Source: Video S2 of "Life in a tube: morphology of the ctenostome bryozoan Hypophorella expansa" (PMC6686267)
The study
The authors re-examine the anatomy of Hypophorella expansa, a colonial bryozoan that lives between the layers of parchment-like polychaete tubes. They observe live colonies and use fluorescence staining and confocal microscopy on fixed ones. Each colony has thin stolons with oval, transparent feeding individuals (autozooids) attached. An autozooid holds a soft polypide with a gut and a ciliated tentacle crown (lophophore), and reaches the tube lumen through a small borehole in the tube layer.

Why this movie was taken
It is an overview of several live autozooids in place in the tube of Chaetopterus sp., dredged at 30 m depth at Rovinj, Croatia, and filmed before fixation. Single panel, ordinary light microscopy in natural colour; no stain or fluorescent marker is described, and the animals are untreated. The tube wall forms the yellow-brown background. No clock or scale bar is visible; frame interval and magnification are not stated. Many successive frames are duplicates.

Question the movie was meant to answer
What do living autozooids do inside the tube wall, which of their parts move, and how do these change position relative to the boreholes?

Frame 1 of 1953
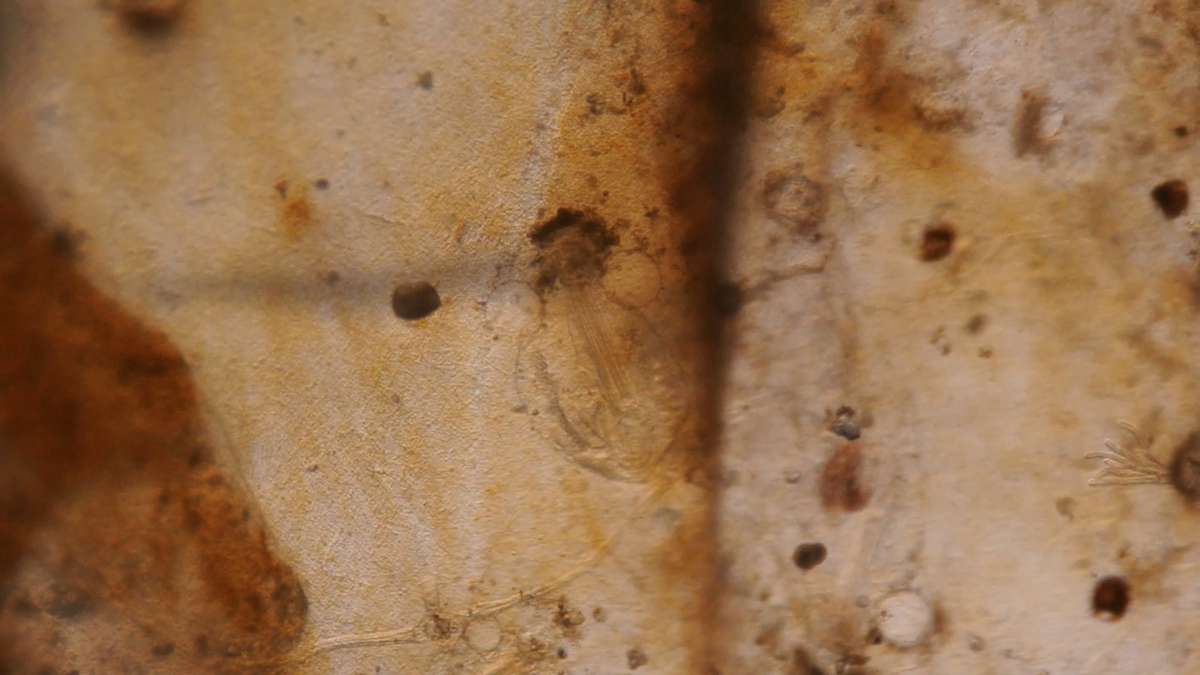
The system is a *Hypophorella* colony living between the layers of a *Chaetopterus* tube, where thin stolons connect transparent feeding zooids. Each zooid is a shallow chamber holding a polypide, and its borehole gives the tentacle crown access to water in the tube lumen. In bryozoans generally, body-wall muscles raise coelomic pressure to push the crown out, and retractor muscles pull it quickly back. Cilia on the extended tentacles drive the feeding current.

The zooid near the centre appears retracted: a bundle of fine parallel strands, probably folded tentacles within their sheath, runs from the dark-rimmed aperture into the oval body, and no crown is evident outside. The paired round, clear swellings beside the aperture are probably the vesicles known from this species, thought to keep space open between tube layers. A neighbour is in the opposite state, with slender tentacles fanned out beside its dark borehole, so zooids of the population can be active independently. The reddish-brown body between them might be a filled gut, but its owner is unclear.

Other dark round spots are probably boreholes, some perhaps unoccupied. The movie tests which parts move, and whether polypides extend and withdraw through these openings. One frame cannot show ciliary beating or muscle action.

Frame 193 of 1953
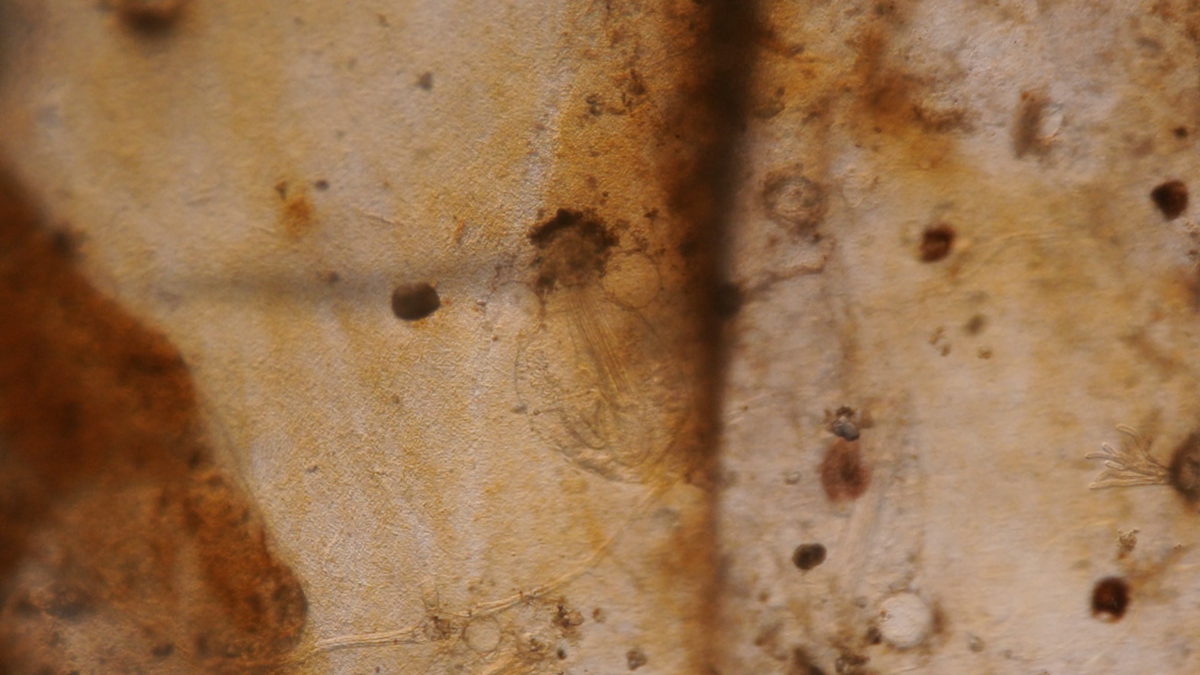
The neighbouring zooid keeps its crown out of the borehole throughout, with only small changes in posture. Its tentacles are short, bent and blunt, so it may be only partly expanded, and feeding is uncertain. A clump of particles beside the crown stays almost still at first, then turns granular as it shifts in depth or tumbles, and finally moves past the crown toward another borehole without being captured. Bulk water flow could carry it as well as a ciliary current.

The main event is in a third animal. The reddish body and the pale parallel strands beside it jump together, away from the clear round vesicle, in two abrupt steps late in the interval. Moving in the same instant suggests one polypide: a retracted tentacle bundle with a food-filled gut, whose aperture probably lies beside that vesicle. Short contractions of its retractor muscles would give such jerks. The body also looks rounder with a darker centre, partly because it turns or squeezes and perhaps partly because its far end slides under the dark granular mass.

The central zooid stays retracted until the last few frames, when its soft parts begin to rearrange: the curved dark band along the body fades and looped contours fill the basal end. No polypide has yet left the body.

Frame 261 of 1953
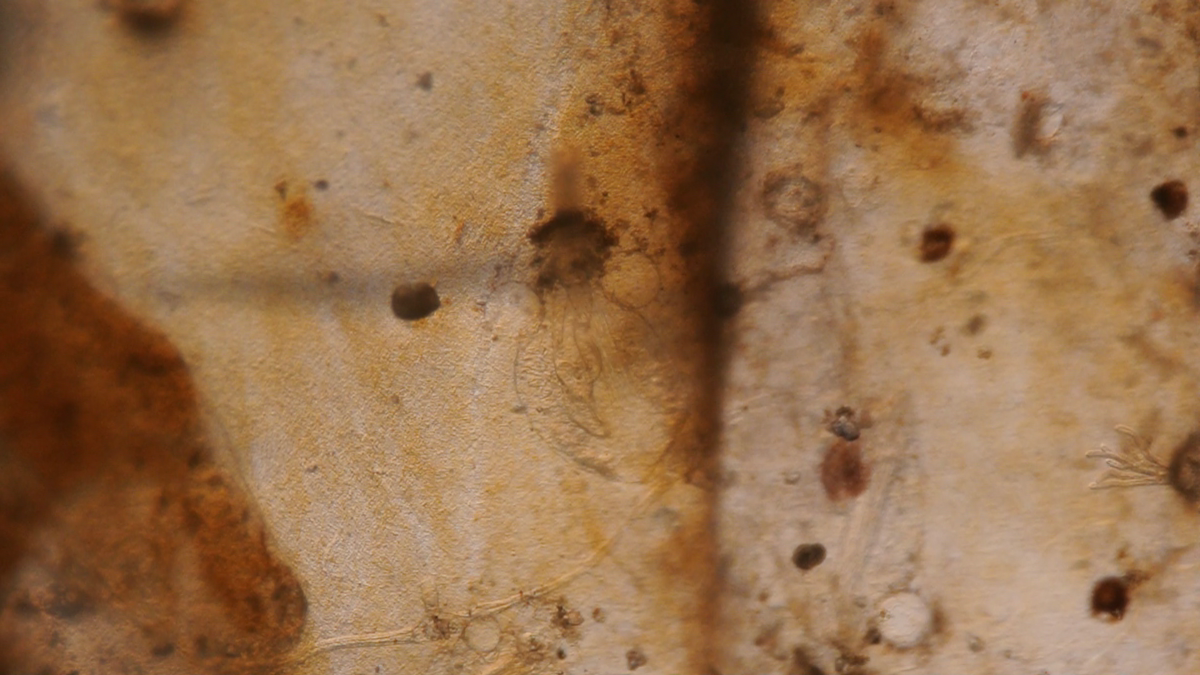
The central zooid is now everting its polypide. From the start of the interval the parallel tentacle bundle slides toward the aperture and the looped gut behind it is drawn along, clearing the basal end. After the middle of the interval a blurred column appears beyond the dark rim of the borehole and lengthens. It is probably the tentacle sheath and still-closed crown rising into the tube lumen, out of the focal plane; no tentacle fan is visible yet.

The lophophore and gut moving together fits a polypide pushed out as one unit by coelomic pressure, as in other bryozoans, while the retractors relax. Neither muscle action is resolved here, and the body outline and the paired vesicles hardly change, so any squeezing of the body wall must be subtle or out of plane. The advance is gradual over tens of frames.

The neighbour keeps its crown extended. The particle clump drifts on to the rim of the other borehole and comes to rest there, so it was passing the crown rather than being gathered by it. The reddish gut and its strands hold their new position.

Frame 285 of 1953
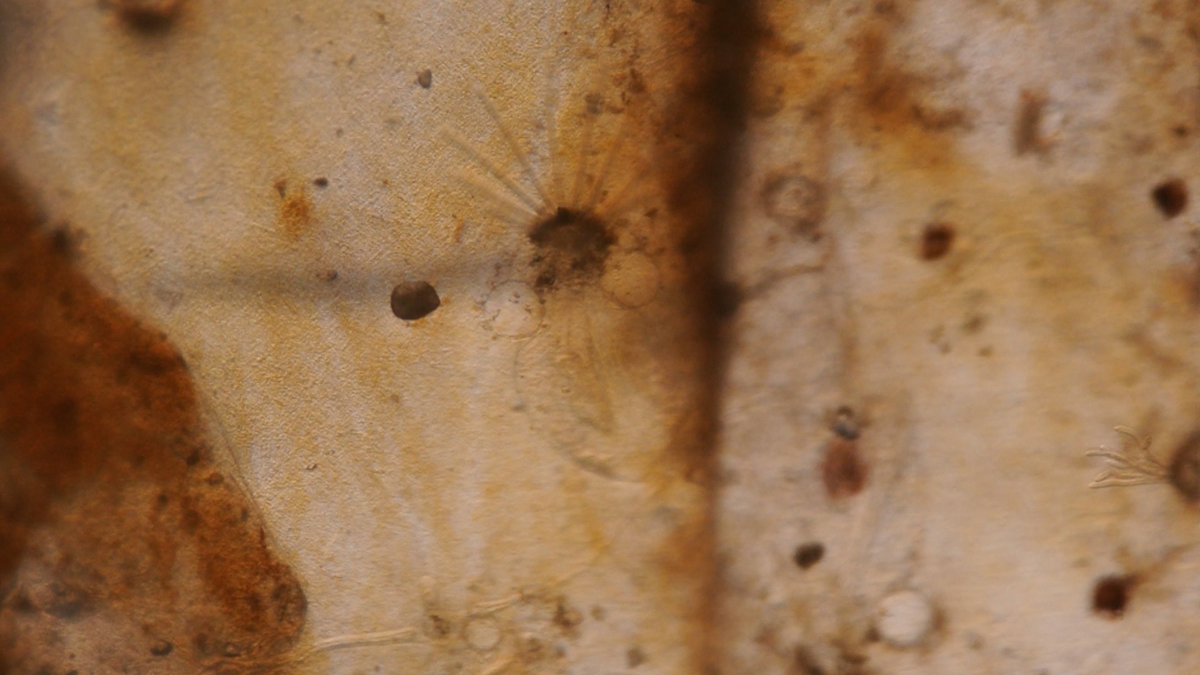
The central zooid has finished pushing out its polypide and now opens its tentacle crown in the tube lumen. The column beyond the borehole widens, then separates into individual tentacles that splay into a broad fan within about a dozen frames. This confirms that the column was mainly the closed lophophore.

Opening looks like a separate step from eversion: the gut loop barely moves while the tentacles spread, so little further advance of the polypide seems needed. Once clear of the confining aperture, the tentacles probably bend outward through their own elasticity and longitudinal muscles. Fine strands converging on the aperture inside the body may be the stretched tentacle sheath or retractor muscles, ready to pull the crown back.

The vesicles keep their size. The focus shifts toward the crown at the end, so the gut's fading is not further movement. The fan is in feeding posture, but neither ciliary beating nor particle capture is resolved. The neighbour stays extended.

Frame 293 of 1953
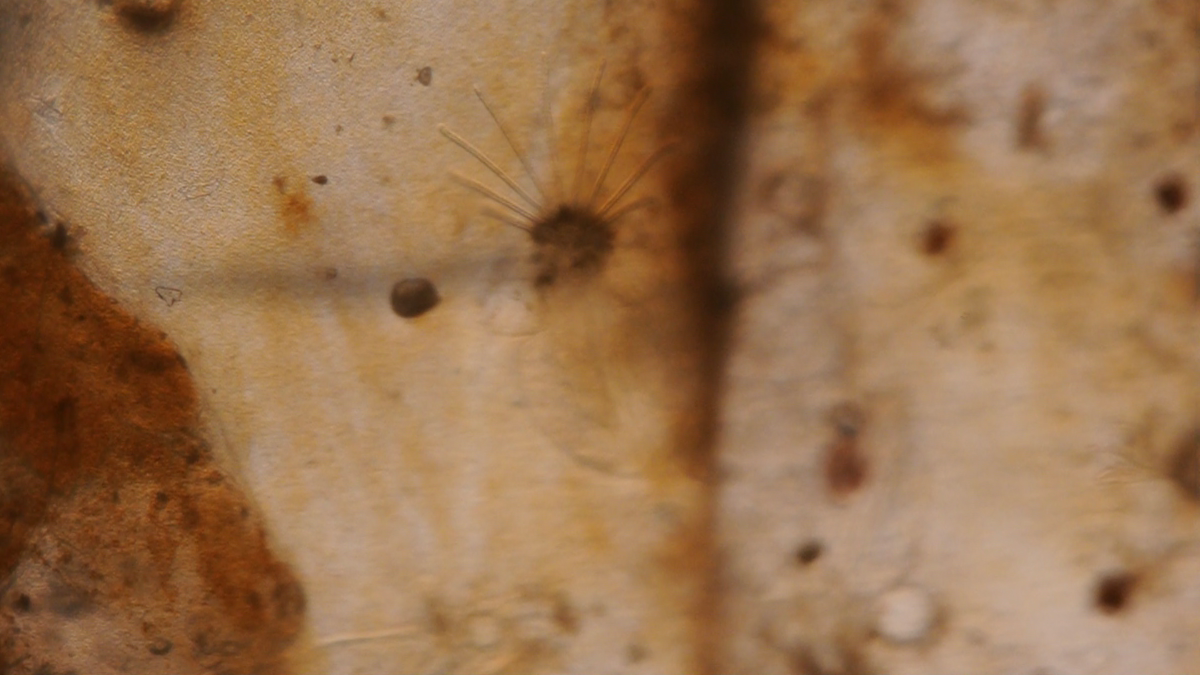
The central zooid simply holds its newly opened crown in the feeding posture. Its tentacles keep the same spread and length, and as the focus climbs to their level they resolve as about eight or nine straight, separate rods radiating from the borehole, with others perhaps hidden. Such stiff, even spacing probably reflects fluid pressure in each tentacle's coelomic canal and the supporting matrix around it. In bryozoans generally, this posture lets the lateral cilia of adjacent tentacles drive water between them. Beating is still not resolved.

The crown sharpens while the vesicles and body outline blur, which places the feeding organ at a different depth from the zooid: the body stays between the tube layers and only the lophophore reaches the lumen. The neighbour's crown fades with everything around it, including its borehole and the reddish body, so this is loss of focus, not withdrawal. Its tentacles remain faintly visible outside.

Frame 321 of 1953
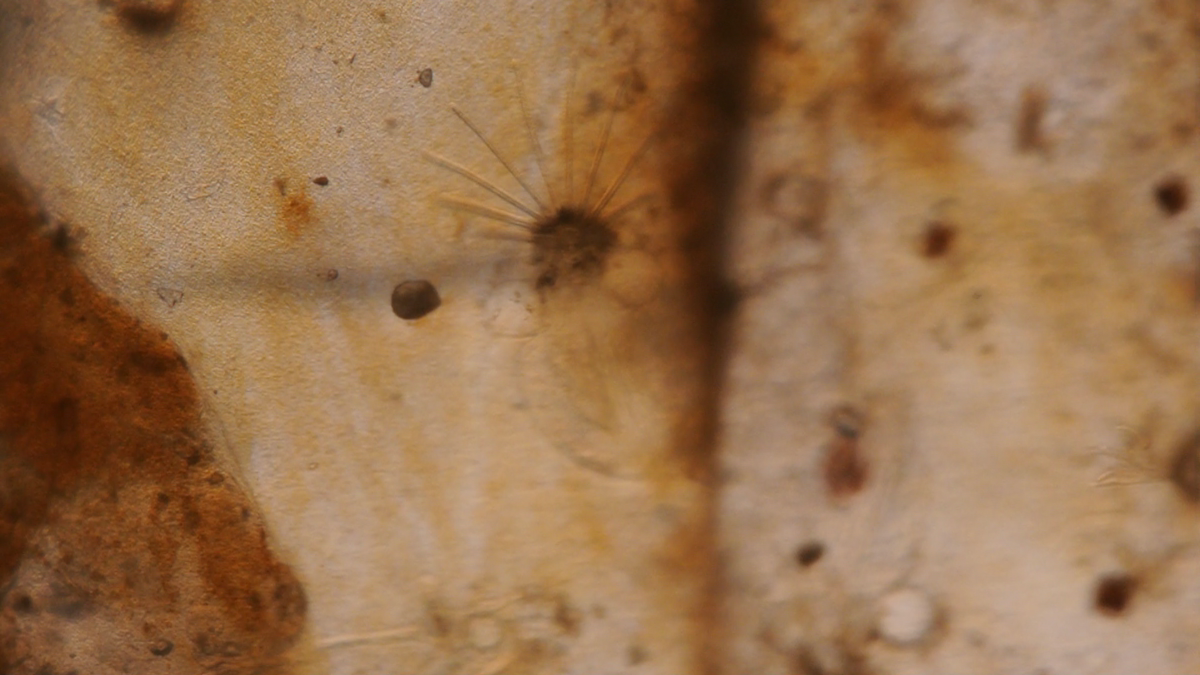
The central zooid keeps its crown out and open, but now swings it sideways as a unit. The tentacles hold their posture at first; then, within about eight frames, those on the flank away from the dark fold in the tube swing lower, while those on the fold side turn upright. All turn the same way, by roughly 12 degrees or slightly more at the peak, and the fan has already swung back by about a third of that when the interval ends. It never closes.

Since the tentacles stay straight and the borehole rim does not move, the turn probably originates at the lophophore base or the flexible everted tentacle sheath, not in individual tentacles. In other bryozoans, muscles there can tilt or rotate the crown, a "scanning" that may sample water from a new direction. A fast swing followed by a partial recoil would suit a brief muscle pull against an elastic sheath. A passing current could also push the crown. Some tentacles blur as focus drops back, so part of their apparent shortening is optical.

The neighbour's tentacles become clearer again, still outside, supporting the earlier reading that it never withdrew. The vesicles do not visibly swell or shrink.

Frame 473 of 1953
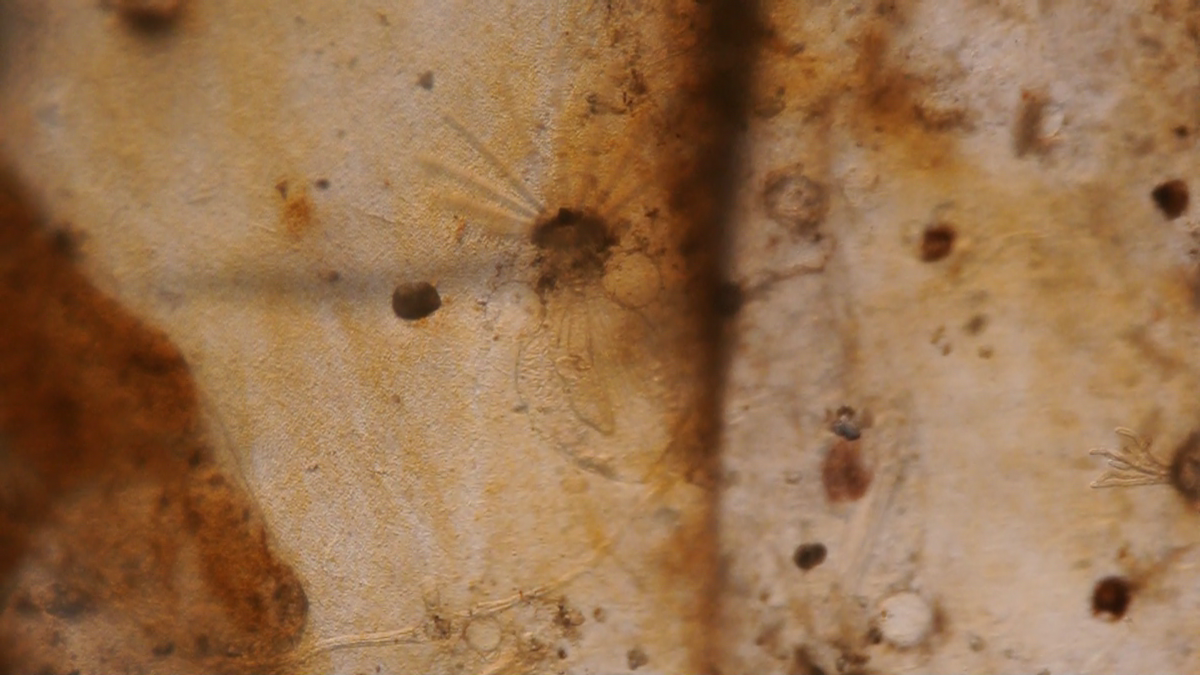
The central zooid holds its crown open while the tilt partly relaxes. The fan recoils until about five degrees of the turn remain, then creeps slowly back in the direction of the swing by a few degrees. The fast turn was therefore mostly a transient, on a slowly changing posture.

One tiny particle drifts slowly between the two animals, and another passes just outside the central crown's tentacle tips at a similar slow pace. Neither is drawn in, so at their distance and depth no feeding current shows. They may lie beyond its reach.

Late in the interval, focus drops to the body, blurring the crown. The paired vesicles reappear with no obvious size change, and the gut's tapered end is still drawn up from the basal wall, with fine strands running from the aperture toward it. The polypide therefore stays everted, probably with its retractors relaxed.

The neighbour's tentacles still look short, bent and blunt, unlike the straight rods of the central crown. The reddish gut of the third animal resolves beside a separate dark, granular mass.

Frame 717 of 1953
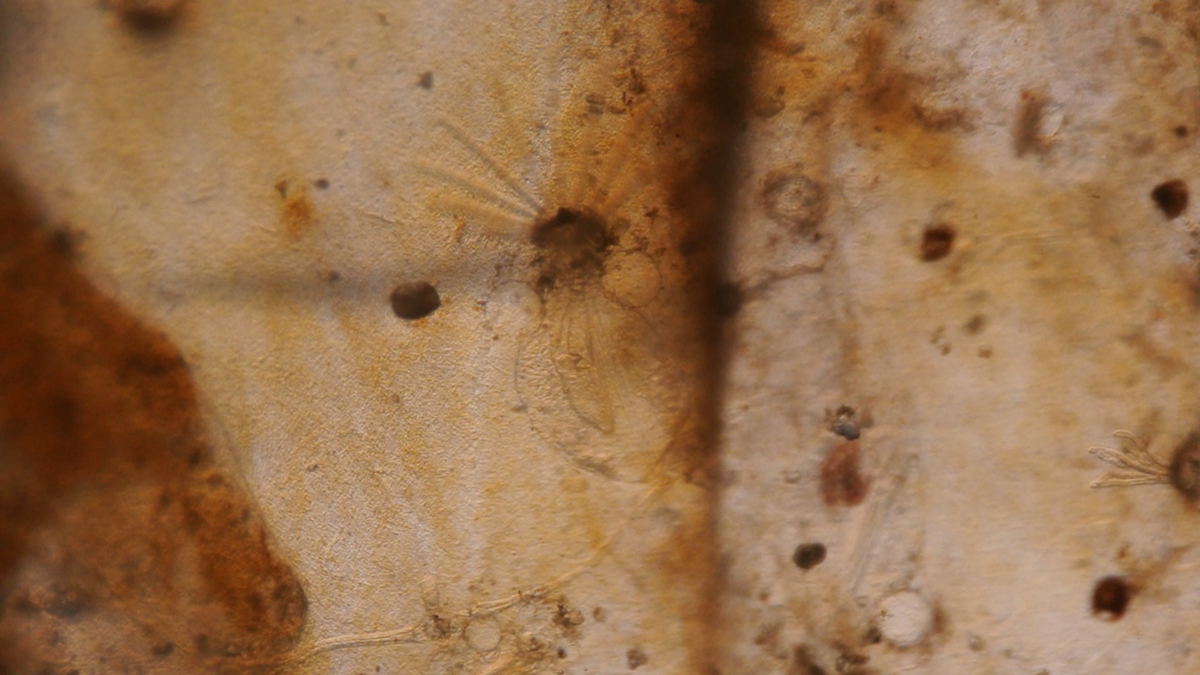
The central zooid keeps its polypide everted and its crown open, and now shows the first sign of a feeding current. A small particle sweeps in from open water along a curved path toward the centre of the fan, several times faster than the particles drifting outside. It slows sharply among the tentacles and then lingers there to the end. In bryozoans generally, tentacle cilia draw water down into the crown in this way. Capture or swallowing is not resolved, and the particle could lie at a different depth. A larger particle meanwhile slides past the outer tentacle tips and curves away slowly, so the inflow seems confined to the crown's opening.

The gut's tapered end remains drawn up from the basal wall, and the vesicles and body outline are unchanged. Holding this position probably needs sustained coelomic pressure with the retractors relaxed. The neighbour's bent, short crown is also unchanged.

The reddish body shifts toward the vesicle together with the pale strands, so the third polypide is creeping outward inside its chamber. Its flank notch and dark interior rearrange meanwhile, which could be a working stomach or the gut turning as it slides. Such movement argues against a brown body, the inert remnant of a degenerated polypide.

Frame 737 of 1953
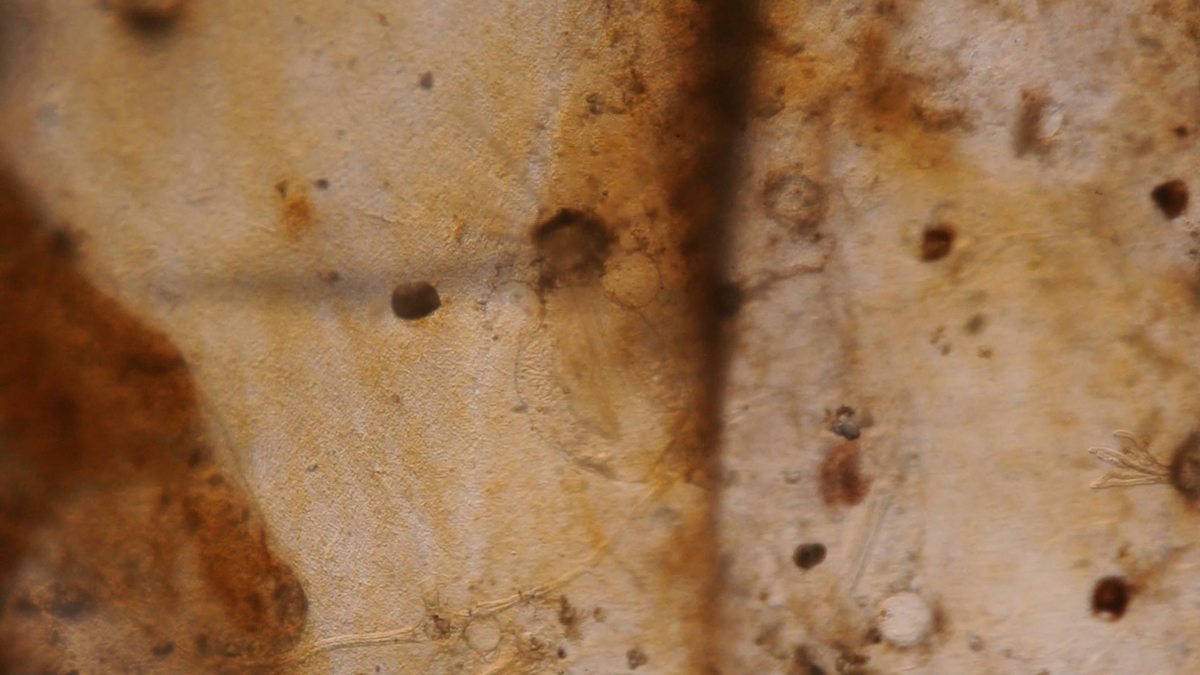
The central zooid abruptly withdraws its polypide. Its crown stands open and unchanged for most of the interval, then virtually vanishes from the lumen within the last few frames, while a smeared, streaky mass fills the body below the aperture and hides the gut. The vesicles and borehole rim stay sharp, so this is not loss of focus. The smear and faint traces of tentacles outside suggest motion caught within one exposure or blended frame.

Eversion and opening took nearly a hundred frames, so the two directions probably use different motors: slow hydrostatic pressure outward, and direct pull by retractor muscles inward. In other bryozoans these retractors are among the fastest-contracting muscles known, and the withdrawal serves as escape. The strands seen inside the body earlier may be these muscles, but their shortening is not resolved.

No trigger is certain. The particle lingering within the fan until shortly before is one candidate. The tube itself does not shift, which argues against a strong knock. So far the neighbour's crown stays out and the third polypide does not jerk, so only this zooid has responded.

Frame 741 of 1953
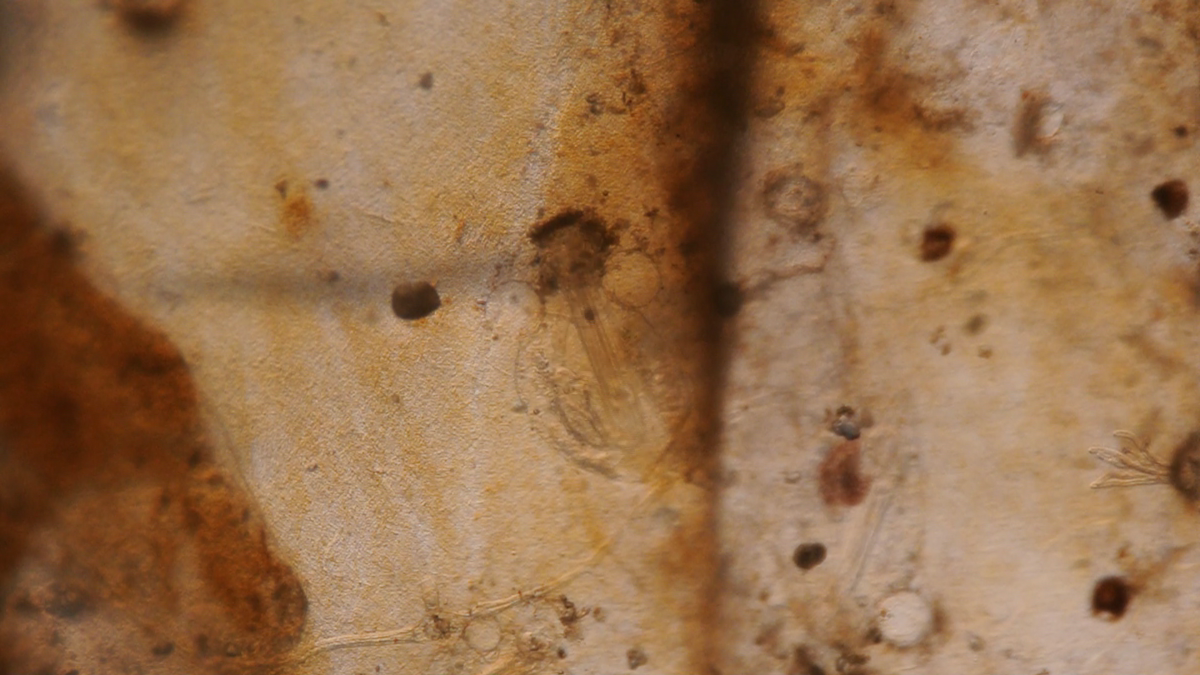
The central zooid has completed its withdrawal: within about three frames, the smear gives way to a packed, retracted polypide. The tentacles now lie inside the body as a straight, parallel bundle running from the aperture toward the basal end, no crown remains in the lumen, and looped contours, probably the folded gut, again fill the basal end beside them. This restores the arrangement seen before eversion and confirms that the smear was the polypide in motion.

The lophophore and gut must share a narrow chamber, so the gut probably folds as the retractor muscles pull the crown base inward. The returning volume has to be accommodated, perhaps by relaxation of the body-wall muscles; the vesicles do not visibly swell, which argues against them as the main reservoir.

A small dark body now lies over the tentacle bundle just below the aperture, where none was seen before. It could be the particle that had lingered inside the fan, trapped as the crown closed and was dragged in. A faecal pellet is another possibility, since in this species the anus opens on the tentacle sheath close to the vestibule (PMC7496372). The neighbour's crown remains out.

